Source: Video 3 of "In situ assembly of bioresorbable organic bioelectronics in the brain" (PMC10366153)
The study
The authors inject a conductive polymer (A5) mixed with a monomer (ETE-S) into the brain of adult zebrafish through a thin glass capillary, apply a low voltage to polymerize the monomer, and test the material as a soft, temporary electrode. One day later, brains are removed and cut into live sagittal slices, 300-400 µm thick, containing the polymer.

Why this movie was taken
It belongs to the electrical stimulation experiments. The slice had received voltage pulses earlier, through a 10 µm tungsten microelectrode touching the polymer (Movie 1); no pulses are applied in this movie. The fish are Casper mutants, Tg(elav3:GCaMP6f): neurons express a calcium sensor (green, brighter when calcium rises, read as neural activity). Single panel, 4x objective, slice in artificial cerebrospinal fluid. One frame per second, shown at 10x speed; no printed clock. Scale bar 500 µm. Identified from caption and file order; no label in the frames supplied confirms it, and they do not label brain regions, polymer or electrode.

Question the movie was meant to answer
With no pulses applied, does the calcium signal in the slice change over time, and if so where and with what timing?

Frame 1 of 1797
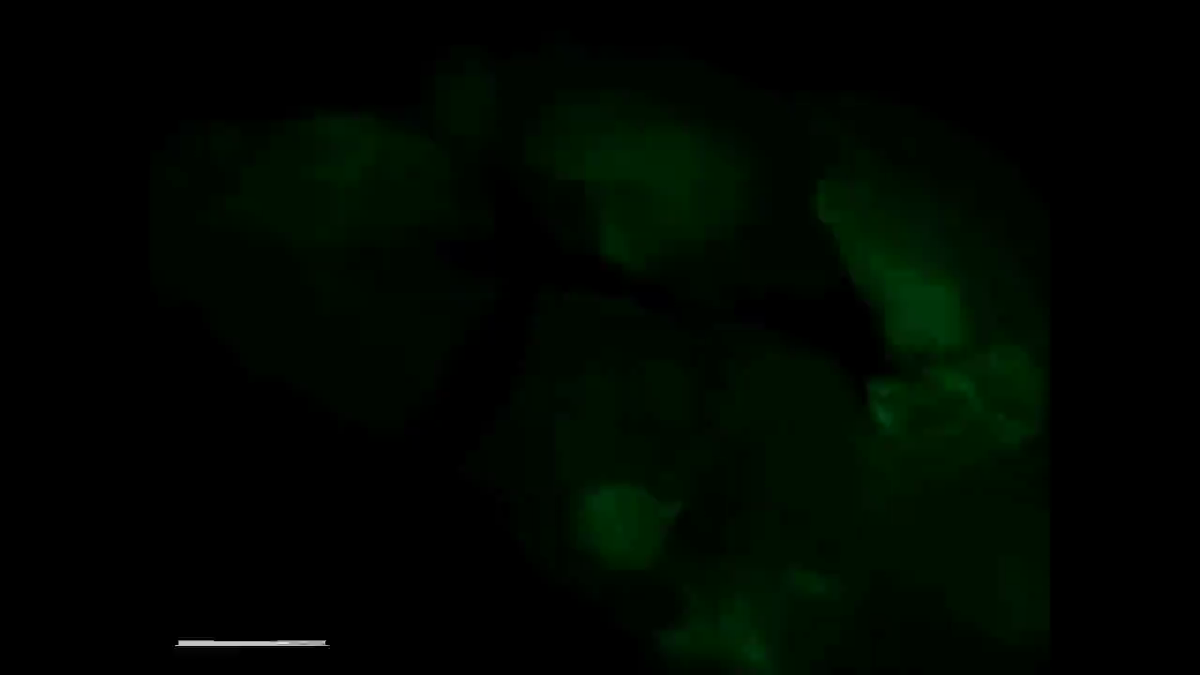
This is a live slice of adult zebrafish brain in which neurons carry GCaMP6f, a sensor that brightens when calcium binds it. When a neuron fires, calcium enters through voltage-gated channels and, at excitatory synapses, through some glutamate receptors; pumps and exchangers then clear it, so a burst should appear as a rise and slower decay. At this magnification each patch pools many cell bodies and processes. Roughly 1,800 file frames played at 10x probably hold about 600 acquired images, so I count three file frames as about one second of tissue time.

The outline suggests forebrain at one end, optic tectum over a dark ventricle-like cleft, probably cerebellum at the other end, and hypothalamus below, but no labels confirm this. Neurons in the elongated band of the presumed cerebellum, the patchy tissue beneath it and a compact rounded ventral group shine most. One frame cannot separate active neurons from those that express more sensor, are more densely packed or lie nearer focus.

In the earlier movie of the same slice, cerebellum and tectum were steady for about two minutes before the first pulse, and each pulse then drove the cerebellum, usually with the tectum. The test now is whether these circuits change their calcium with no pulse. Any change could be intrinsic, or a lasting effect of stimulation, slicing injury or the implant, whose position cannot be identified here.

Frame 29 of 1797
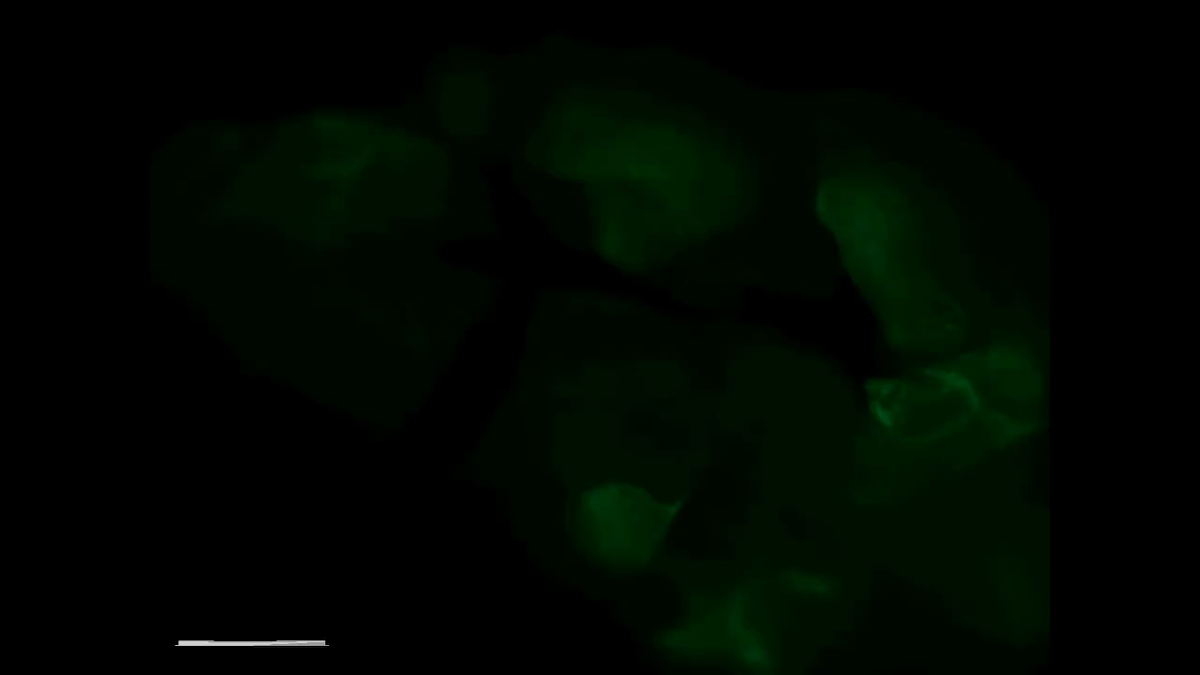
Neurons in the presumed cerebellum are changing their calcium without any pulse, and its two ends do so at different times. The end next to the patchy hindbrain tissue is bright at the start and loses about half its signal by frame 13, roughly four seconds, so my first frame was not a resting baseline there: it probably caught the tail of a burst as pumps and exchangers cleared calcium. The band is dimmest around frame 22. Its middle and its opposite end, nearer the tectum, then begin to rise and are clearly brighter by frame 29.

Cerebellar neurons can fire intrinsically and excite one another through local synapses, so separate groups bursting in turn is plausible, but I see no wave crossing the band, and two events cannot show that one triggers the other. Rises confined to part of the band argue against lamp drift. Elsewhere I see no clear calcium event: the sharper hindbrain strands reflect coarse compression of the opening frames.

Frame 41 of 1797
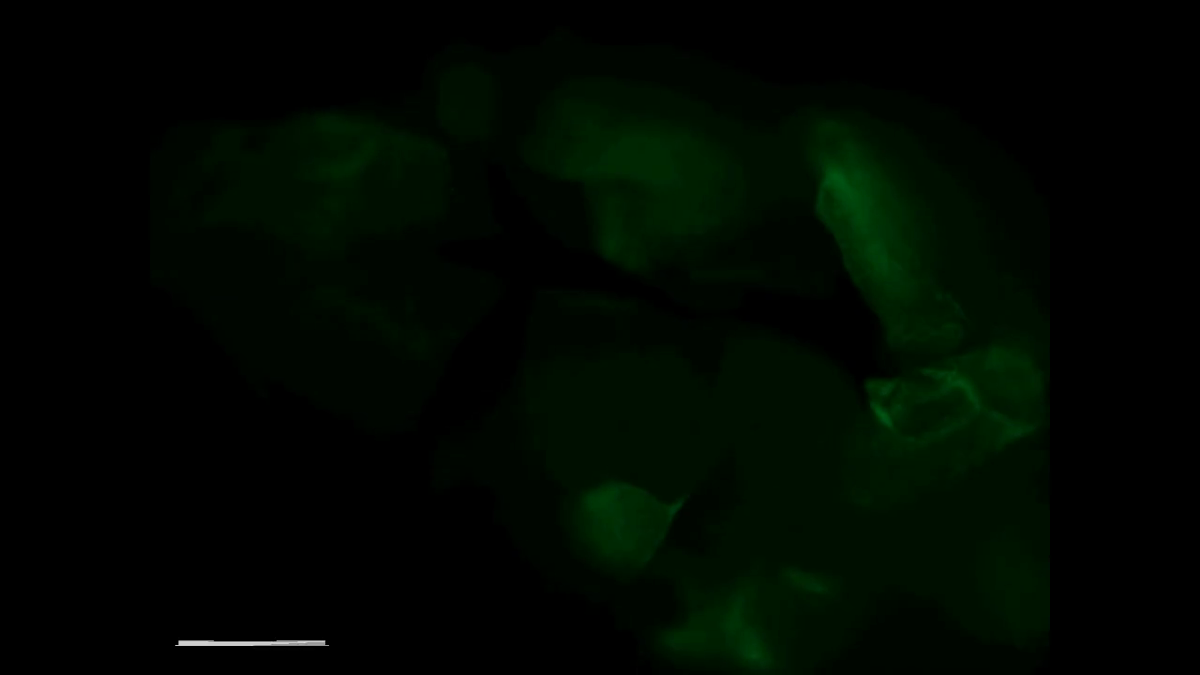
The neurons at the tectal end of the presumed cerebellum have moved from a rising calcium signal into a sustained one. GCaMP6f brightens about two and a half times between frames 28 and 40, mostly within the first two seconds, with a streak along the cleft-facing side and a dimmer cap appearing beyond it, and is still high at frame 41. The sensor itself releases calcium with a half-time near 0.3 second at 20 °C in vitro (PMC5138832), so holding this level for some seconds suggests that repeated firing, or calcium still entering or leaving stores, is balancing clearance.

The middle of the band brightens too, while the end beside the hindbrain stays dim, so this group is active without the whole cerebellum joining. Recruitment along the band is possible, but I cannot trace a moving front. Sagittal slicing should cut many parallel fibres, which run side to side, so any spread probably uses other local connections. The tectum, ventral group and hindbrain strands show no comparable rise, making this a local event.

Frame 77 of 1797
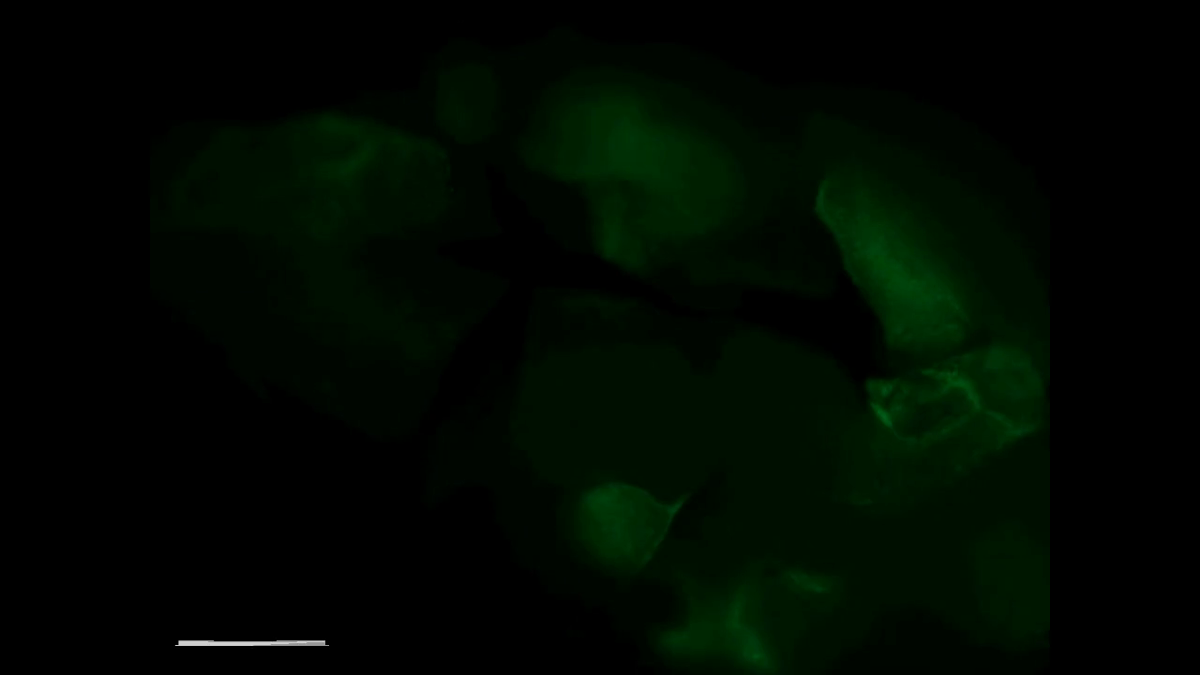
The presumed cerebellum is handing activity from one group of neurons to another. The tectal-end group peaks near frame 43, sags slightly, and then loses its calcium quickly between about frames 58 and 64, so the burst lasts about ten seconds and ends within two. Such a joint ending suggests that its cells stop together, perhaps through synaptic depression or calcium-activated potassium currents, rather than tiring one by one.

As that group falls silent, neurons at the hindbrain end brighten from about frame 67 and are rising steeply at 77. This end was also bright at frame 1, so it can be active repeatedly. All the tissue gains roughly an eighth to a sixth in signal between frames 37 and 46, which I discount as an imaging step; opposite changes within one band cannot come from it.

Fatigue of one group with release of its neighbour from inhibition could produce this alternation; two independent slow rhythms could too. I see no continuous front.

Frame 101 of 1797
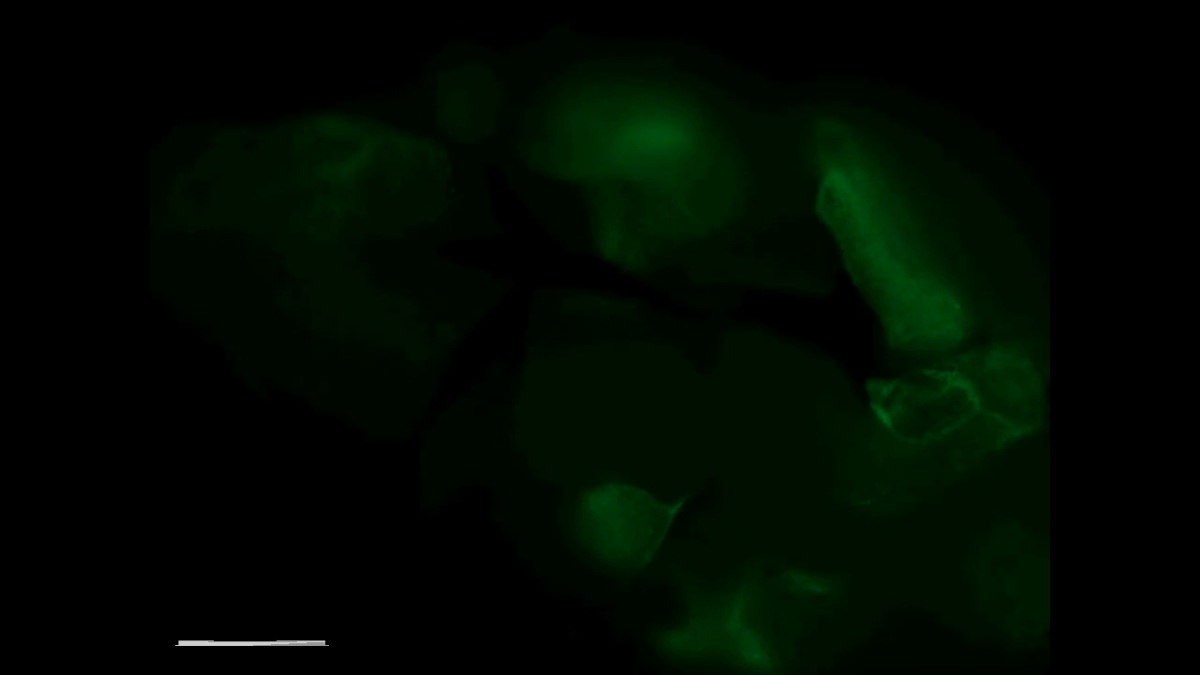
The presumed cerebellum no longer alternates: the bursts at its two ends now overlap. Neurons at the hindbrain end peak between frames 88 and 94 and are already declining by 101, though still well above rest. Between frames 91 and 97 the tectal-end group reactivates, with the same cleft-facing streak and dimmer cap, about 21 seconds after its first onset. The same layout suggests that one local circuit recovers and fires again, though two events do not establish a rhythm. The overlap weakens my idea that one group must fatigue to release the other from inhibition; separate, loosely coupled bursting fits better.

The presumed tectum now joins in. A focus appears by about frame 75 and strengthens, and by frame 101 its centre lies roughly 100 µm nearer the cerebellum than at 82, about 17 µm per second. Such slow movement probably reflects successive recruitment of neighbouring neurons rather than direct axonal conduction. It begins before the tectal-end burst, but timing alone does not show that it drives it. The ventral group and hindbrain strands stay steady, arguing against a lamp change.

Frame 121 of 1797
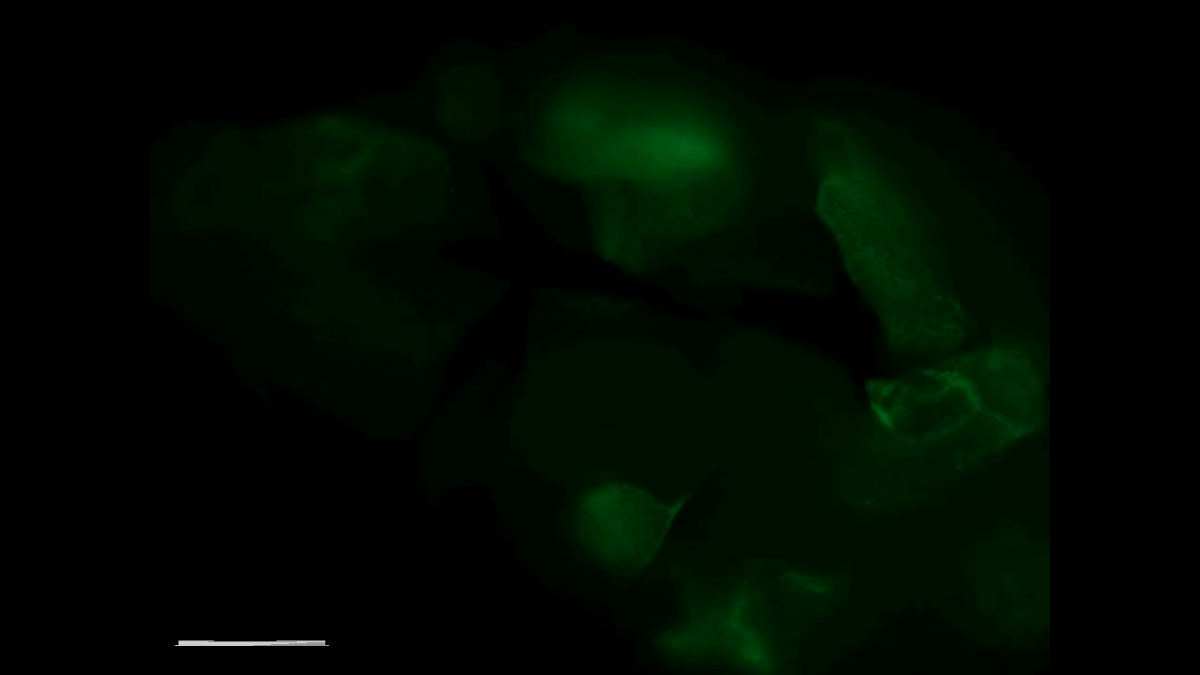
The presumed cerebellum quietens while the presumed tectum becomes more active. The hindbrain-end burst is half gone by frame 106 and the tectal-end burst by 124. The two bursts switched on about six seconds apart and go off about six seconds apart, each lasting around ten seconds. Each group therefore seems to end on its own clock, probably through its own synaptic depression or potassium currents, and a shared stop signal is not needed.

In the tectum, neurons nearer the cerebellum keep joining. The half-risen edge covers about 400 µm between frames 74 and 107, near 37 µm per second or 2 mm per minute, while tissue on the forebrain side follows more slowly and is half-risen by about frame 103. Activity thus spreads both ways from its start. The pace is far below axonal conduction and overlaps the 1.7 to 9.2 mm per minute given for spreading depolarization (PMC9410770), so diffusing potassium or glutamate is as plausible as stepwise synaptic recruitment. The cerebellum dims on schedule as tectal activity grows, giving no sign that the tectum drives it.

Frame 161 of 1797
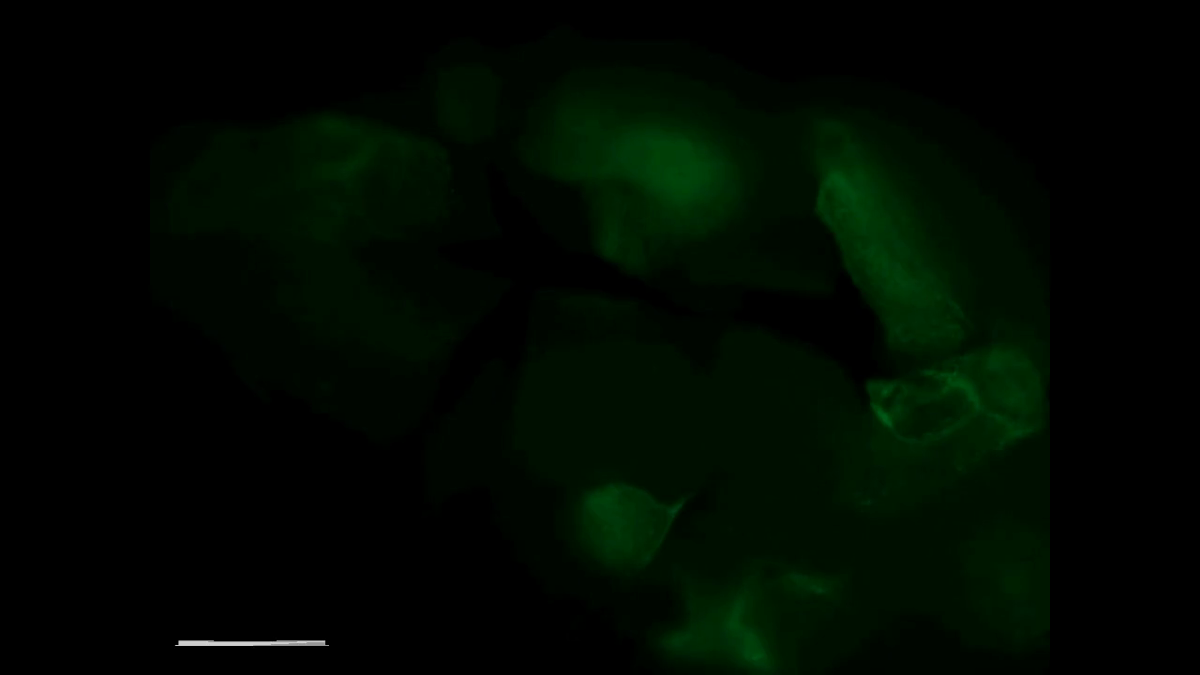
The presumed cerebellum starts another round of bursts as the tectal event passes its peak. Calcium is lowest around frames 128 to 134, rises in the middle by 139 and at the tectal end by 148, with the same streak and cap, and is just climbing at the hindbrain end at 161. This is the third tectal-end burst, with onsets about 21 and 18 seconds apart, which strengthens the case for a slow local rhythm, probably set by recovery from synaptic depression or calcium-activated potassium currents. The middle led this time, so the order within the band is not fixed.

In the tectum, neurons on the forebrain side peak near frame 121 and have lost most of their gain by 141. Superficial cells nearer the cerebellum peak near 136, while deeper cells are half-risen only around 128 to 140 and peak later still, so the focus sinks about 100 µm by 161. Deeper neurons are therefore recruited late, and are not simply the last to tire. The cerebellum rises while this focus is bright, so it did not need the tectum to fall silent. The ventral group and hindbrain strands stay steady.

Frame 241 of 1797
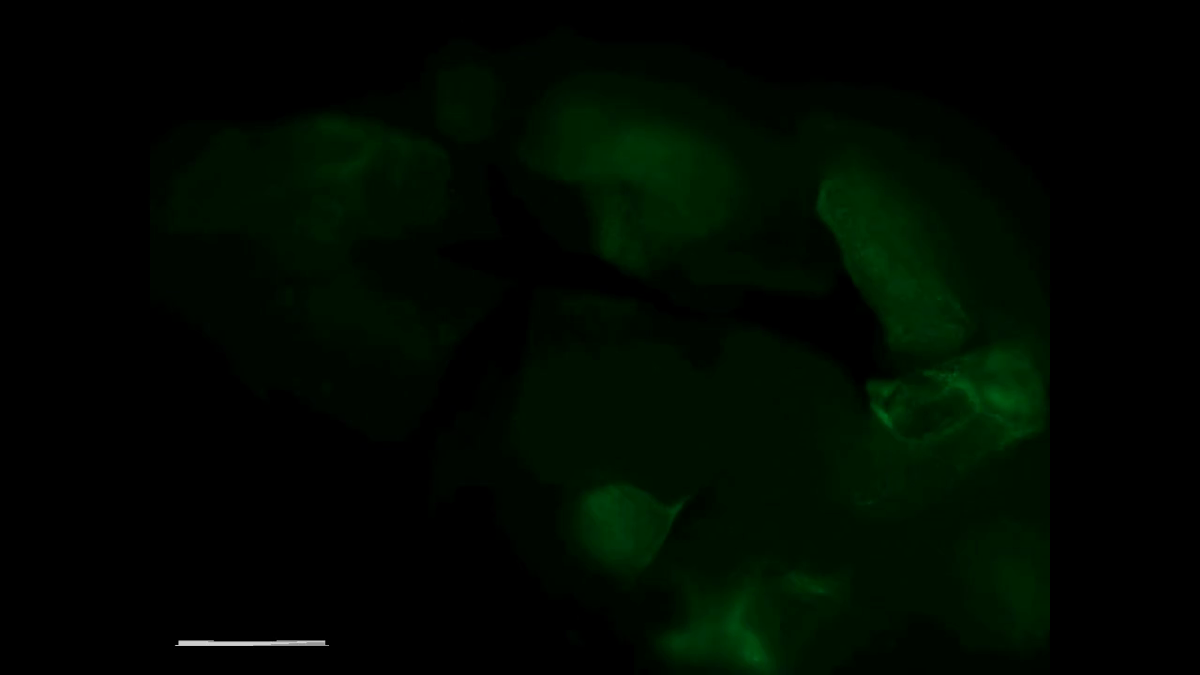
The two ends of the presumed cerebellum keep separate times. The hindbrain end bursts again around frames 166 to 193, some 30 seconds after its previous onset, while the tectal end drops out at 175, returns at 202 with the same streak and cap, and falls by 235. Tectal-end onsets now lie 21, 18 and 18 seconds apart. Two rhythms of about 18 and 30 seconds drift past each other, which explains why the ends sometimes alternate and sometimes overlap without any need for mutual inhibition. The middle stays fairly bright throughout, and the hindbrain end is already rising again at 241.

The presumed tectum has lost nearly all its raised calcium by about 190 and shows no comparable burst afterward, so the cerebellum can keep cycling without one.

In the hindbrain tissue behind the ring of strands, neurons on the far side have been brightening gradually since about frame 100 and are close to a plateau by 235, while the core and the part meeting the strands are still climbing. A rise spread over some 45 seconds is far slower than the cerebellar bursts and points to a separate local source. The ventral group stays steady.

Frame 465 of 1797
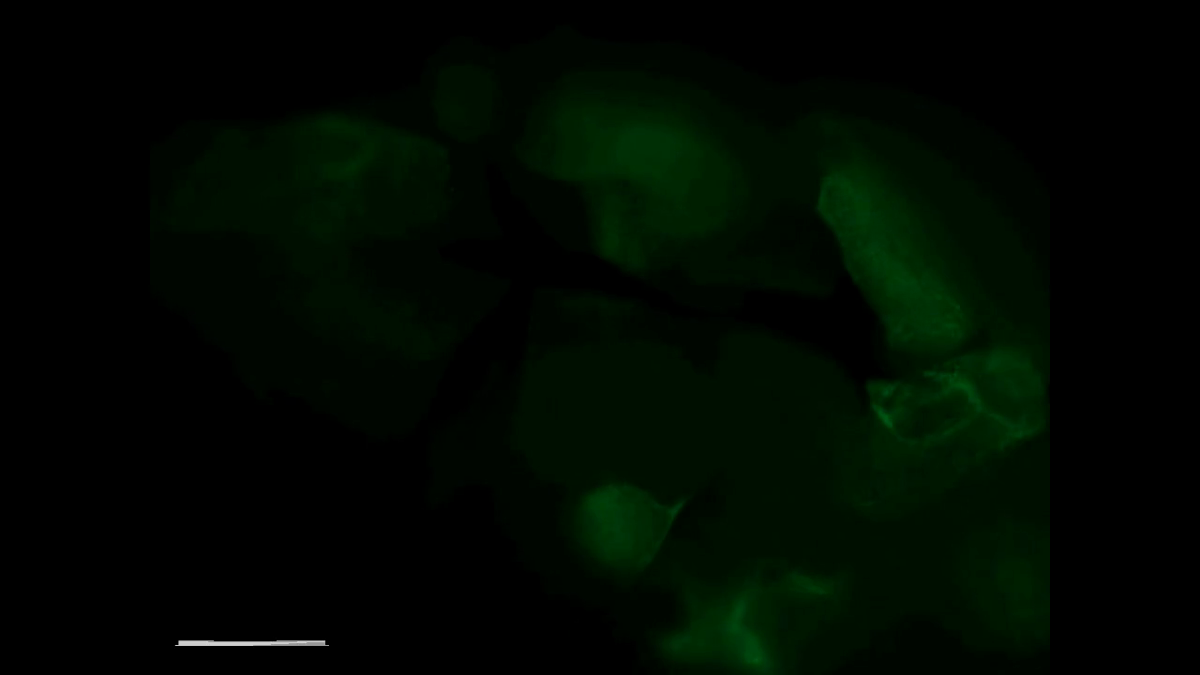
The presumed cerebellum keeps cycling, but its bursts come faster and grow smaller. Tectal-end onsets near frames 253, 292, 319, 352, 382 and 442, with a weaker rise near 415 between the last two, shorten the cycle from about 18 to about 10 seconds. Hindbrain-end onsets near 247, 325, 388 and 448 shorten from about 27 to about 20. The tectal-end swing falls to roughly half its early size and the hindbrain-end swing to a third, because peaks are lower and troughs shallower. Shallower bursts probably leave less depression to recover from and so repeat sooner, or the cells within each group are losing step; pooled calcium cannot separate these.

The hindbrain tissue behind the ring of strands completes a long event. Its far side starts to fall near 265, the core near 280, and the part meeting the strands peaks last, near 316, about 180 µm and 27 seconds after the far side; all are back near rest by 430. Such a slow handover suggests neighbouring cells recruited in turn. Cerebellar bursts continue throughout, so the two sources seem independent. The ventral group shows no clear event.

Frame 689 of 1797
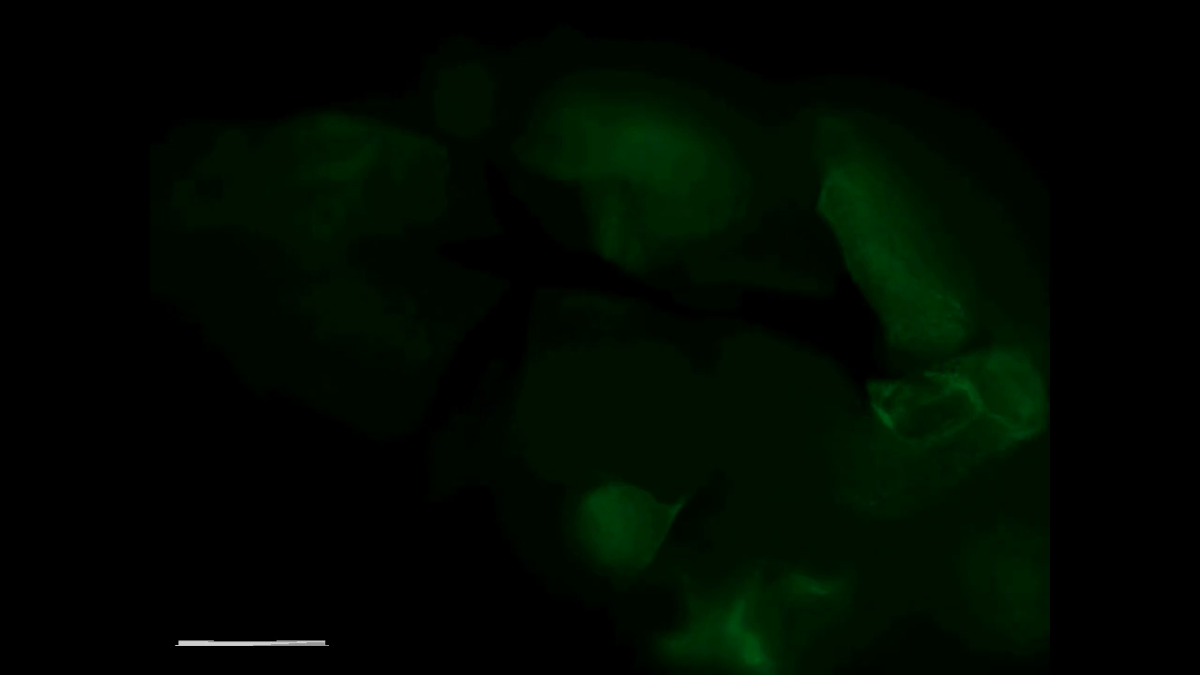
The presumed cerebellum's cycling is running down. Tectal-end bursts can still be picked out near frames 472, 496, 526, 580, 637 and 688, but with uneven gaps and about a quarter of their early swing or less. The hindbrain end gives its last clear bursts near 514, 559 and 613, and by the last of these its swing is about an eighth of the first. The average signal in the band barely falls, so bleaching or cell death does not explain the loss; the bursts become shallower around a steady level. Desynchronization within each group, or lasting synaptic depression, would do this.

The hindbrain tissue behind the ring of strands starts a second long event. Its far side, at rest near 520, climbs from about 560 and is still rising at 689, so this population can restart after several minutes and needs much longer to recover than the cerebellar groups. The part meeting the strands gains little so far. It rises while the cerebellum weakens, but one such pairing does not show coupling. The tectum and ventral group show no clear event, so activity remains regional.

